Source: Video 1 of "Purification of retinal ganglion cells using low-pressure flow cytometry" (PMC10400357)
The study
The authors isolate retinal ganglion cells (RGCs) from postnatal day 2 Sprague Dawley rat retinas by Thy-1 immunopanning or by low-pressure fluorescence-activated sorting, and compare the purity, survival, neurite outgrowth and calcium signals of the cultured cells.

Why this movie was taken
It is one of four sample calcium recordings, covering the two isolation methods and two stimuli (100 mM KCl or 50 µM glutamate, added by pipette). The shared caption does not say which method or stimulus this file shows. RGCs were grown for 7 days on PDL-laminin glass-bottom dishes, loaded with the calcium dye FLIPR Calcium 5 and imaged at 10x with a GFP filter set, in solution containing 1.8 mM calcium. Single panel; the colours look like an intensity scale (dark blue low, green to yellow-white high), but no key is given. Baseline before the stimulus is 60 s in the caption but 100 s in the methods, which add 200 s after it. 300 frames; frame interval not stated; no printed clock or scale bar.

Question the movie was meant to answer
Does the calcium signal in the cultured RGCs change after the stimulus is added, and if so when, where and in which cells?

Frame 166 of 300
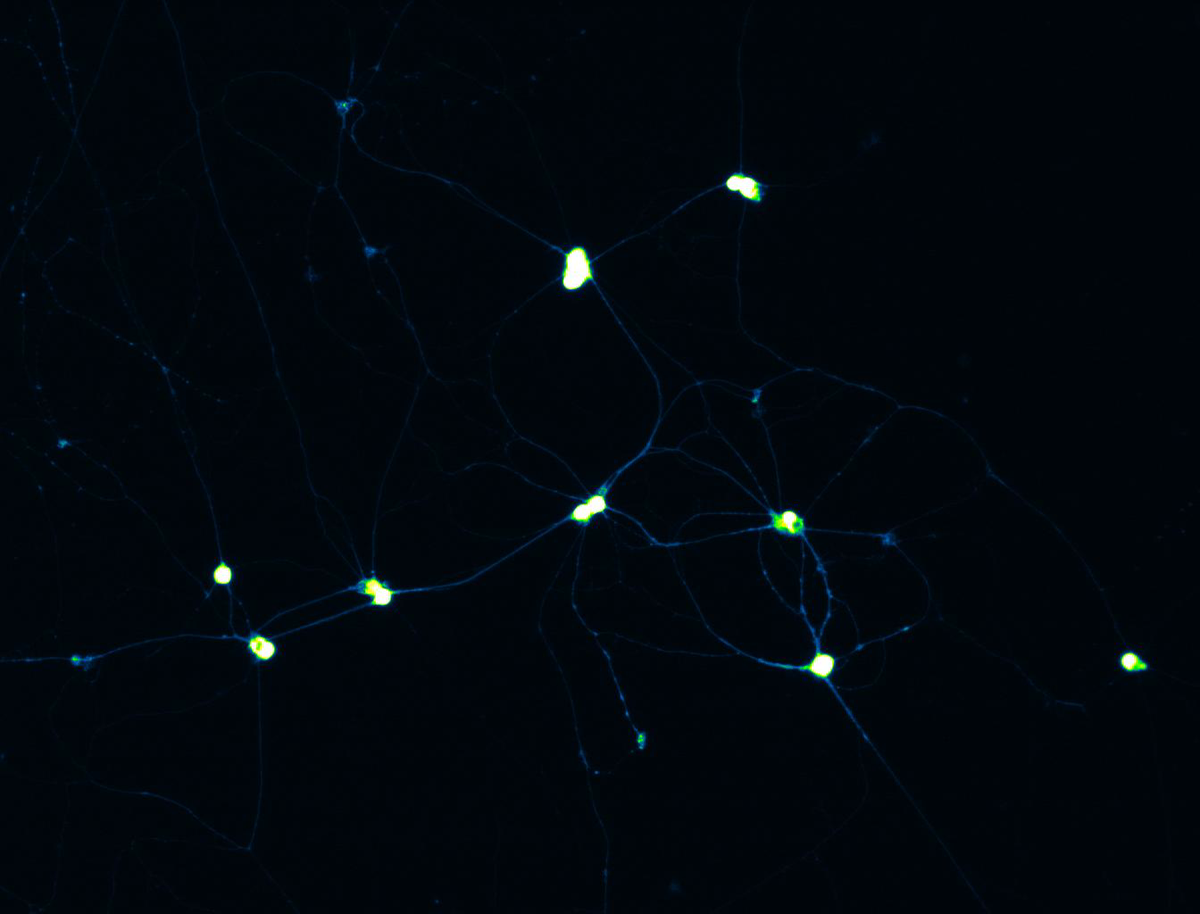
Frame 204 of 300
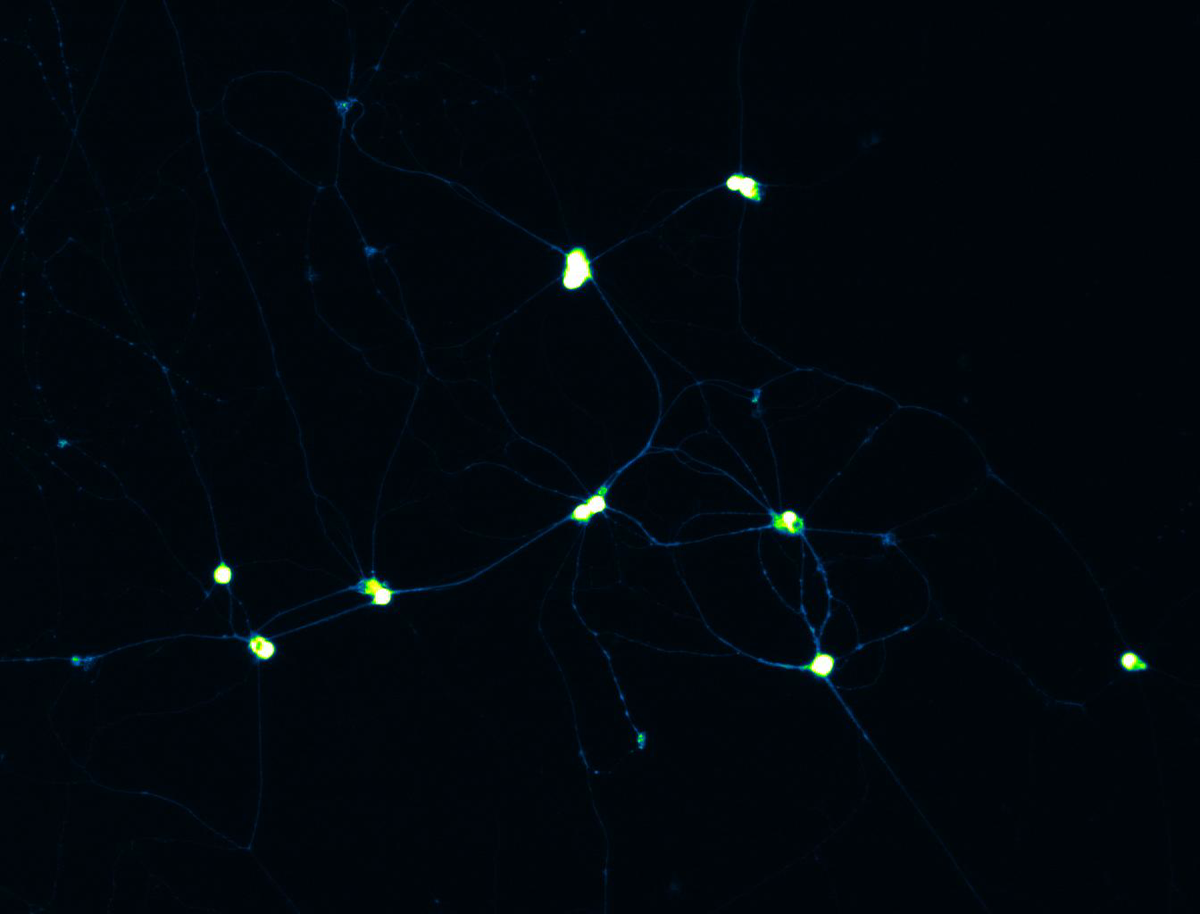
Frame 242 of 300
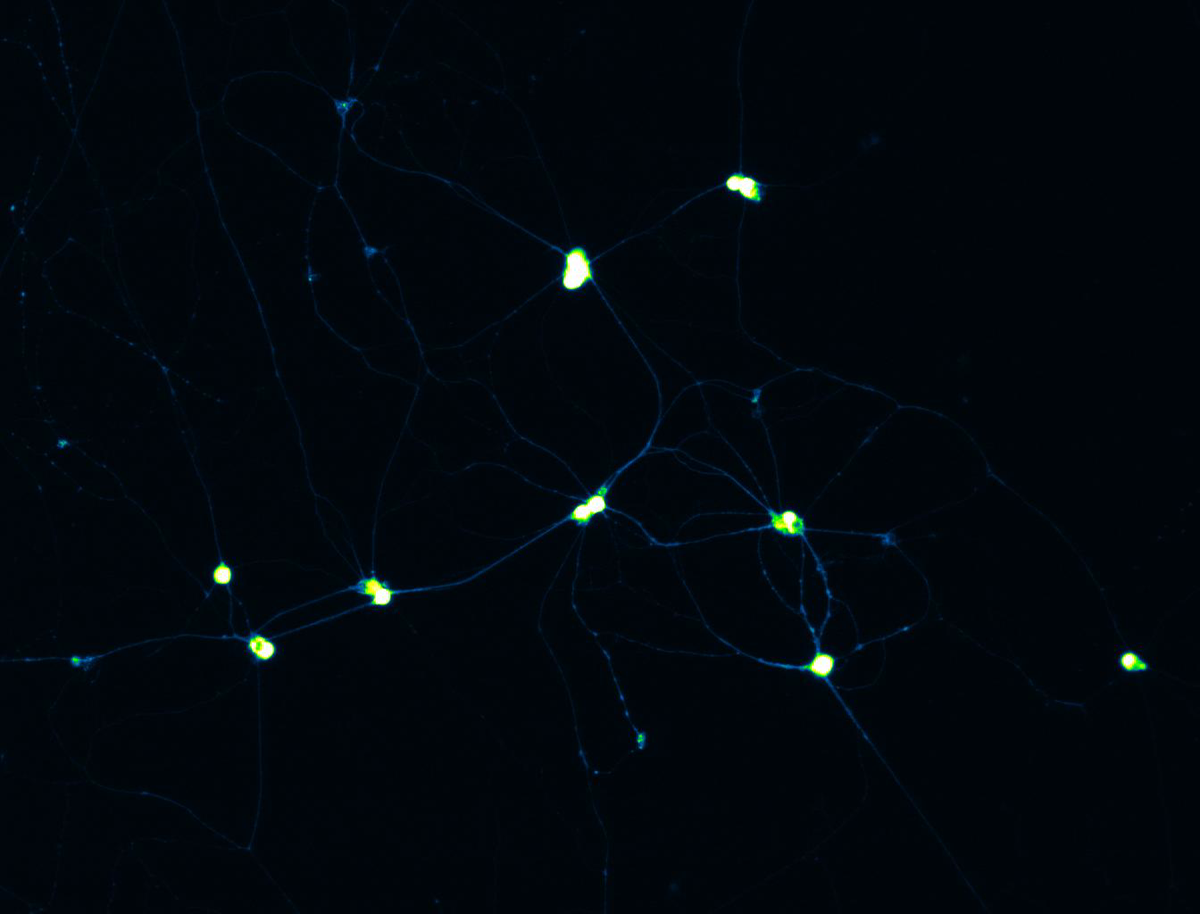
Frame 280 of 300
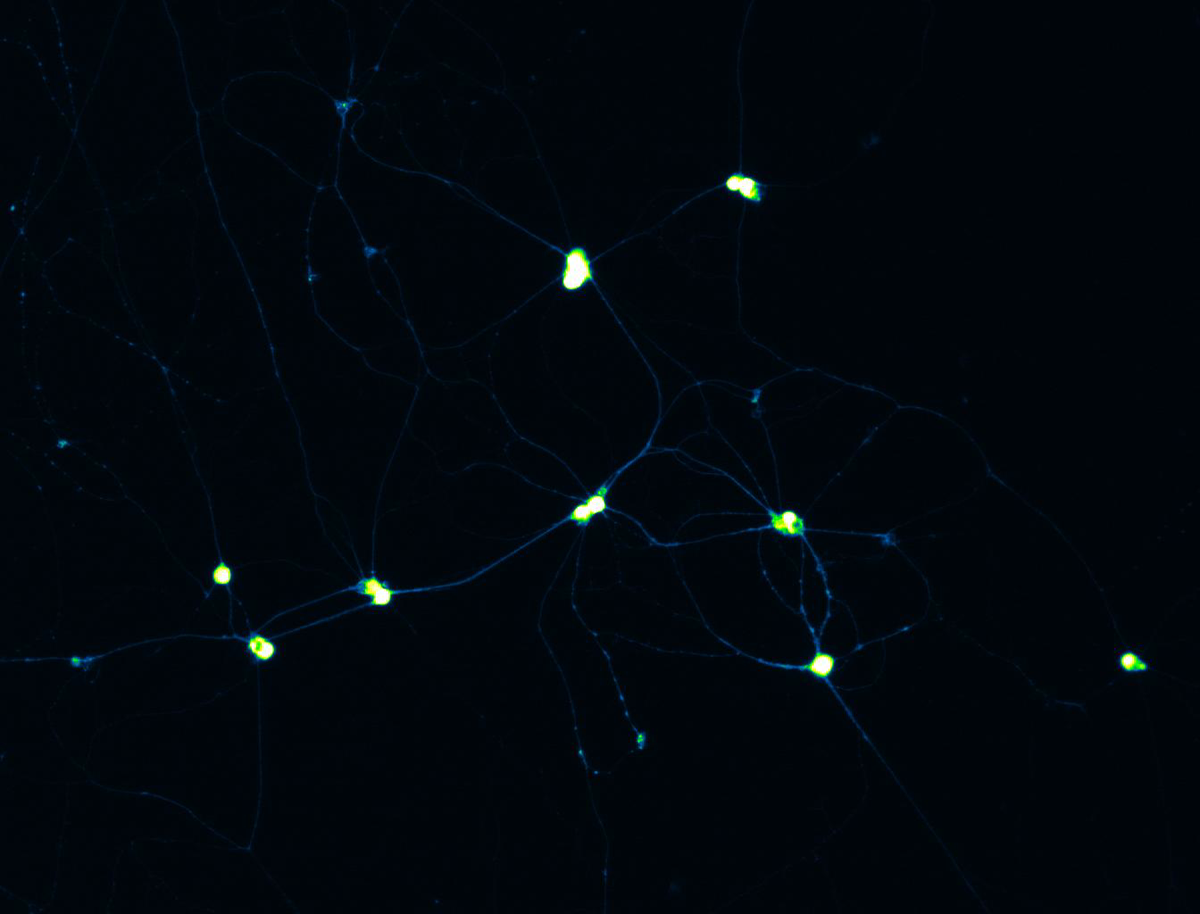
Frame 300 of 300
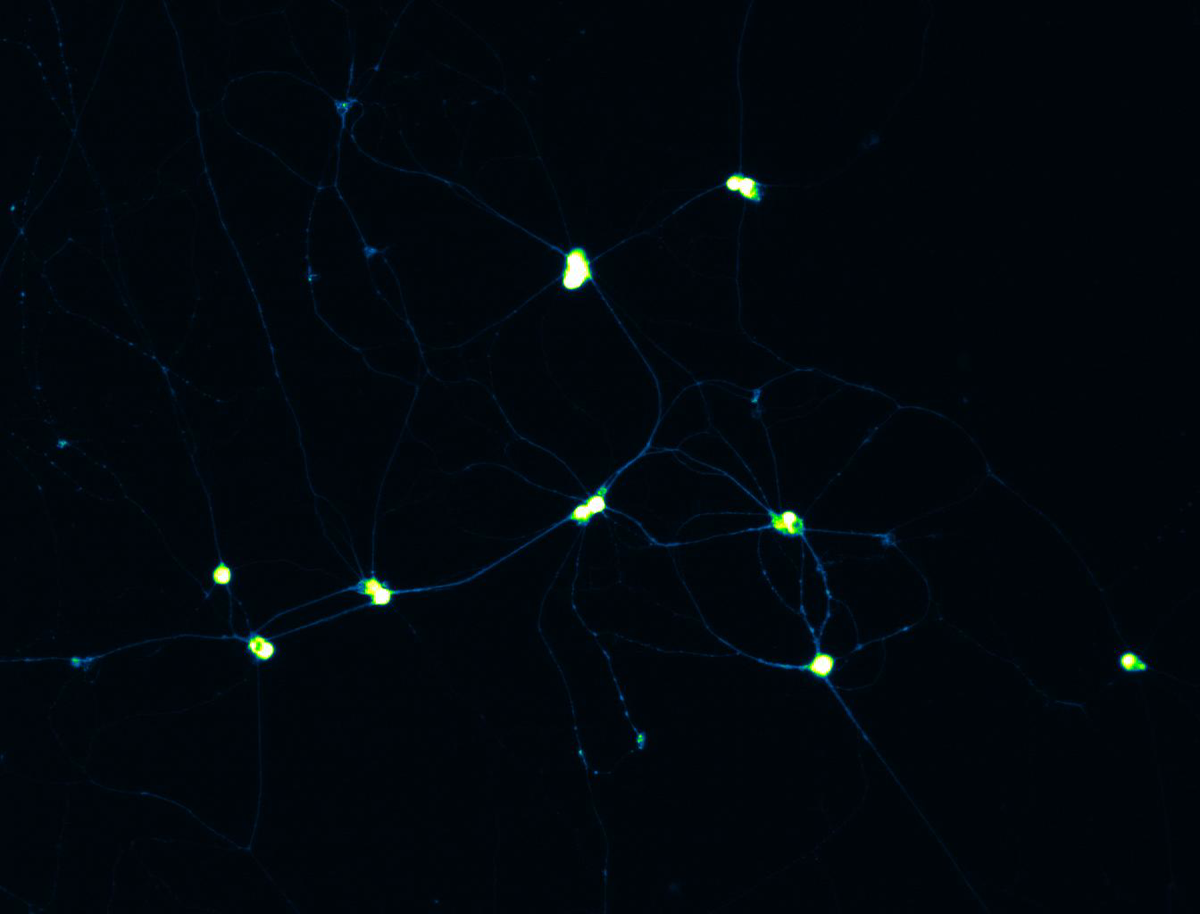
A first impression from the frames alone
A late second calcium rise in one soma, apparently accompanied by its connecting neurite. Seen: after its first peak and fade, the dimmer part of the right-hand clump gained about a fifth between frames 215 and 242 and stayed raised, while most somata sagged. In the close-ups, the arched neurite between this clump and the bundle also looks clearer from about frame 231 than at frames 154 to 206; this is a by-eye reading and was not measured. Inference: if soma and neurite rise together, renewed firing or loss of calcium clearance in one cell is likelier than local soma swelling. The proximal bundle spot rose earlier (frames 166 to 190), so a slow spread along one process is possible but speculative. Established: prolonged glutamate drive can cause delayed secondary calcium rises in other neurons, but the stimulus here is unknown.

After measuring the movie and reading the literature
Late calcium fronts creep along some neurites
In one of four recordings, a second calcium-dye rise travels slowly along a few nerve-cell processes 70-160 frames after the stimulus, and in one case passes from a process through a cell body into another process, while most processes only fade.

What cannot be tested here comes first: there is no volume dye, blocker, calcium-free version, survival record or grey-scale original, the stimulus in this file is unknown, and only one of four movies shows the event. The cause is open.

The first reader saw one dim soma brighten again and suspected that its arched neurite brightened with it. Both are true, and the neurite leads. After the stimulus (about frame 110) the dim part of the right clump fell until about frame 210, then stepped up with onset 227-231 and stayed up. The arched neurite rose by about half while neurites entering the same clump faded. In drift-corrected kymographs the rise moves: lower strand at frames 187-193, shared arch 197-214, soma 217-234, a process on the far side 236-241. All 15 segments of strand and arch fit in order (rho 0.99, 4.4 pixels per frame); the far process fits in fewer segments, and a second exit is near-synchronous. This is one soma.

To avoid picking favourites I traced every neurite branch over 32 pixels. In this movie 18 of 106 rise late and 5 pass a strict ordered-front test, on 3 neurite paths; in the other three movies 1 of 193 rises late and none is ordered. Against the claim, 13 of the 18 rising branches are not cleanly ordered, some because they are short or merge fibres, some without excuse. Hand-drawn paths, chosen after seeing the rise, give five ordered cases of seven drawn; one shows no front and one repeats another.

Focus, drift and bath mixing fit poorly: residual drift is under a third of a pixel, background is flat, neighbours dim and strands 10 pixels apart differ. The one neurite profile measured does not widen, which argues against swelling but is near the optical limit. Firing alone would fill soma and neurite within a frame. Passing of a front from cell to cell is not supported: near the central pair the incoming path steps after the outgoing ones start.

The best reading is a sustained calcium rise creeping inside a few single neurites, at an estimated 3 micrometres per second if the frame interval is one second and a pixel 0.7 micrometre.

The paper's Fig. 6 plots maxima and averaged somatic traces, and the calcium text does not mention such fronts. The nearest paper opened describes slow calcium fronts in cut axons; modelled store waves are far faster. What is left as new is a late front in uncut, bath-stimulated ganglion cells. A volume dye, calcium removal after the first peak, and receptor or store block would decide.

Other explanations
1. Refocus or drift (about 3%): against, neighbours dim, drift <=0.3 px, opposite directions.
2. Bath front, late mixing or second addition (about 7%): against, paths run left, right, up and down; adjacent strands differ. Local transmitter release onto particular neurites is not excluded.
3. Swelling or dye accumulation in varicosities (about 10%): for, one bead rises +81% at (582,754); against, the arch profile does not broaden, but its width is near the optical limit and only this one profile was measured. A volume dye is the missing test.
4. Renewed firing (first reader's view; about 4% as sole cause): against, spikes would fill soma and neurite within a frame, not over 50. For: some rising branches are near-synchronous, so it could contribute there.
5. Loss of clearance at once throughout one cell (about 6%): against, ordered delays in the arch cell; not excluded for the unordered branches.

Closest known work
Nearest opened: PMC8706492 (review of axotomy): a slow calcium front from the cut in Aplysia axons at 11-16 um/s (printed 'pm/sec'), and retrograde calcium waves to the soma. Same: slow front inside a neurite. Differs: cut axon, other animals, recovery in minutes. Left as new: an uncut, bath-stimulated rat ganglion cell culture, a late second and sustained front, and passage through 1 soma into another process.
PMC6045568 (opened; model): constant-speed store-driven dendritic waves, about 1 um/ms, some hundreds of times faster than my estimate. This counts against that modelled mechanism in its plain form.
PMC4547083 (opened): excitotoxic cortical neurons; dendrites lose ATP faster than somata; delayed calcium deregulation cited. No travelling front in the passages read.
PMC9795003 (abstract only): faster dendritic calcium rise on depolarisation in cultured hippocampal neurons; a primary response.
PMC3885580 (abstract only): calcium channels in rat RGC somata and axons; no late wave in the abstract.
From memory, not found by search: Shuttleworth-group work on NMDA-evoked sustained calcium rises starting in CA1 dendrites and spreading to the soma. A lead only; if right, the closest precedent.

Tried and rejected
Relay through the central pair: rejected on timing. Origin at the bundle spot: spot steps at 176-178, but the bundle between spot and strand steps only 4-12% at 174-184 with no order and one segment fits 225, so the origin is unproven. Upper arch strand: weak fits (R2 mostly <0.5), small rise near frame 266, left open. P6 and the abrupt frame-150 step near (345,100): near-synchronous, not counted. Video 3 candidates: traced, not fronts. Unregistered difference maps mixed in drift and were redone. True F/F0 not recoverable (colour map, saturation). Which stimulus this file shows: not resolved from somatic traces. Ten searches, no direct match.

